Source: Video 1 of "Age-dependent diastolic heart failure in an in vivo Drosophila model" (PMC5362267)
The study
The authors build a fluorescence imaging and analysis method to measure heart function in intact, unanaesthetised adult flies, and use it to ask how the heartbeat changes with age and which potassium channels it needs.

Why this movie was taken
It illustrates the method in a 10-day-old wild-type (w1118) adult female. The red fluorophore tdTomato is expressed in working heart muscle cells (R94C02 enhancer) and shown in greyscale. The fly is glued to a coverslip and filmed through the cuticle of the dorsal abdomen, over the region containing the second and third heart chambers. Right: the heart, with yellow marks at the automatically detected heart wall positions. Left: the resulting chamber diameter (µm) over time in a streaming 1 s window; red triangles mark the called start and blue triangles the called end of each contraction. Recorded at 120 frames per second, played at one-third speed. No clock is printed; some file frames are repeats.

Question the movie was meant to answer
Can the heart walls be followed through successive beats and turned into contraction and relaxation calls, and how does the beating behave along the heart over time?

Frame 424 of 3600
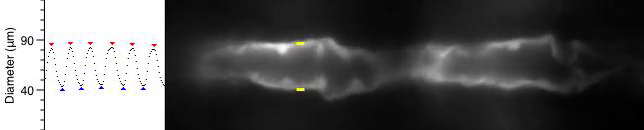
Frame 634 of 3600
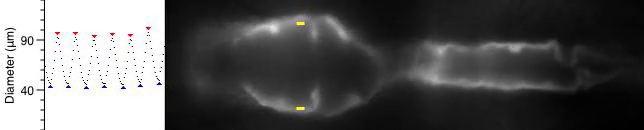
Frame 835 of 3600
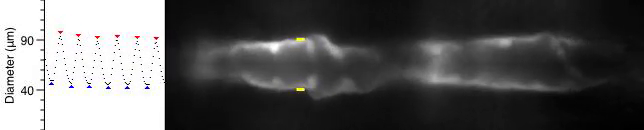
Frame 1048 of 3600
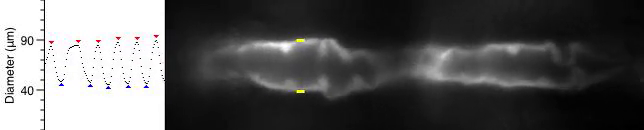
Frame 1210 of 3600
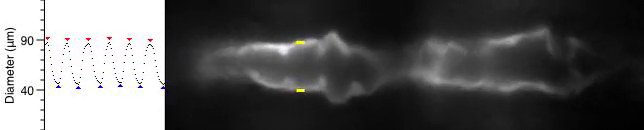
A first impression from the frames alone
The larger peak diameter after reversal may partly come from measuring a different part of the wall. The detector marks stay at a fixed axial position while the wall slides beneath them. In the original direction they lie between the bright spot and the lips. During reversed beating the lips sit almost at the marks. The peak diameter rises at the switch (about 81-86 to 90-98 µm) and falls within the bout, over roughly the time in which the landmark drifts partly back (835-899). The rise read in the notes as better filling could therefore mix true dilation with sampling of a naturally wider ostial site. The chamber as a whole does look large at 634-691, so some real dilation is likely. The match is imperfect: at 933 the wall is strongly displaced again although peaks are modest. This matters for any single-site diameter method when wave direction changes.

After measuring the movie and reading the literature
Fixed gauge slightly exaggerates heart widening at reversal
In one fly, each spell of reversed heartbeat slid the heart wall forward under the fixed measuring point, adding an estimated 1-3 µm to the apparent width, while most of the first jump in width, and much of its later fall, were real changes in heart size.

Limits first: wall points directly under the marks could not be followed, the site effect could not be tested in a second fly, and the decoded frames catch few peaks early in the first retrograde bout.

The fly heart periodically reverses its contraction wave. Here the posterior chamber leads at first, then lags from about frame 455 to 940, 1313 to 1720 and in three later bouts. At the two clear switches to retrograde beating the plotted maximum diameter jumps by 10 and 7 µm. Does the heart open wider, or does the fixed line read another piece of wall?

Both, in this fly. The marks never leave x=296-303. In 5 of 5 retrograde bouts the upper wall near them lies 13-16 µm and the lower wall 10-13 µm further forward at full opening; the lower lip moves only 6-7 µm, so the slide is not uniform. The lips come closer to the marks but stay about 12 µm away.

In the same frames, the fixed site is wider than the tracked point in 40 of 40 retrograde frames, by about 3 µm, or 1.1-3.1 µm if the wall under the marks slides 8-12 µm. Against this, 49 of 84 anterograde frames are also positive, and one irregular anterograde bout averages 2.6 µm. The effect is probably real, but its size depends on the point chosen. At the newly sampled point the anterograde wall is only 1.4-2.1 µm wider.

Real dilation is clearer. Mean width in a window that moves with the wall is larger than in the neighbouring anterograde bouts in 5 of 5 retrograde bouts. At the first switch even the tracked point widens, from about 86 to 99 µm. Over the second bout the trace peak is only 2 µm above its neighbours, no more than sampling could give, yet the front of the chamber opens from about 62 to 80 µm. The single site lies where the wall changes least.

The first reader's second argument is not supported: as peaks fall early in a bout, the spot at opening moves by about 1 µm or less, while the tracked width falls too.

The 50-day wild type repeats the landmark shift, and larger retrograde peaks only early on.

The paper plots this reversal and step (Fig. 1E) and derives stroke volume from the single site; no treatment of the slide was found in the parts read. The cause of the slide is untested. This is a modest methodological caution from one animal.

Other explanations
(1) Sampling only, no dilation: against, moving-window width is higher than neighbouring anterograde bouts in 5 of 5 retrograde bouts, and peaks fall with a steady spot. Probability 0.03.
(2) Dilation only, no site effect: against, 40 of 40 retrograde frames positive. For, 49 of 84 anterograde frames are positive too, one anterograde bout reaches 2.58 µm, and a slide of only 4-6 µm would leave 0.4-2.0 µm. Probability 0.12.
(3) Apparent slide from focus, brightness or tilt: against, upper wall, lower wall, lips and posterior chamber all move the same way. Tilt out of plane cannot be excluded in one 2D view. Probability 0.05.
(4) Detector error on unfolded ostial wall: against, an independent edge measure gives r=0.966 with the trace at x=300 and a similar offset in both directions. Unlikely.

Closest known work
Opened: PMC5362267 (source) plots the same step but, in the passages read, not the slide or its effect. Opened: PMC6121077 (mosquito retrograde flow; passages only): heart direction alternates; its 'diameter' hits concern hemocytes, not the heart wall. Abstract openings only: PMC2944847 (alternating waves and abdominal contractions, mosquito), PMC6224482 (tracking contracting hearts in a co-moving frame), PMC6447591 (Drosophila OCT segmentation). Wasserthal 2007 (heartbeat reversal in Drosophila), cited by the source, was not available. Established knowledge: fixed-line measurements err when tissue slides through the line. Left as new: the measured slide at reversal and an estimate of its effect on this site's diameter, in one fly.

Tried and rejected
Against or inconclusive: peak height versus spot position within bouts r=-0.35 (R1), -0.27 (R2), -0.06, -0.31 and +0.71 (anterograde), so position does not drive beat-to-beat peaks. A first whole-wall correlation gave smaller shifts (-6, -8); local registration gave 10-16 for the walls and 6-7 for the lip. My first statement that the slide grows steadily anteriorly was wrong: the lips move least while the chambers on either side move more. A small top-wall feature near x=308 hardly moves, perhaps because different folds are matched. With an offset of +19 instead of +16.5 the anterograde difference becomes -1.55 to +1.63, so the zero depends on the chosen point. Strict peak selection failed in early R1 through aliasing of an 18-sample beat with 6-sample decoding. Retrograde bout 2390-2480 had trace peaks (81.2) barely above its neighbours (80.4, 79.4). Video 2 wall registration was inconsistent. Video 1 could not be reopened at full rate. Video 3 was not opened (sarcomeres, no diameter trace).

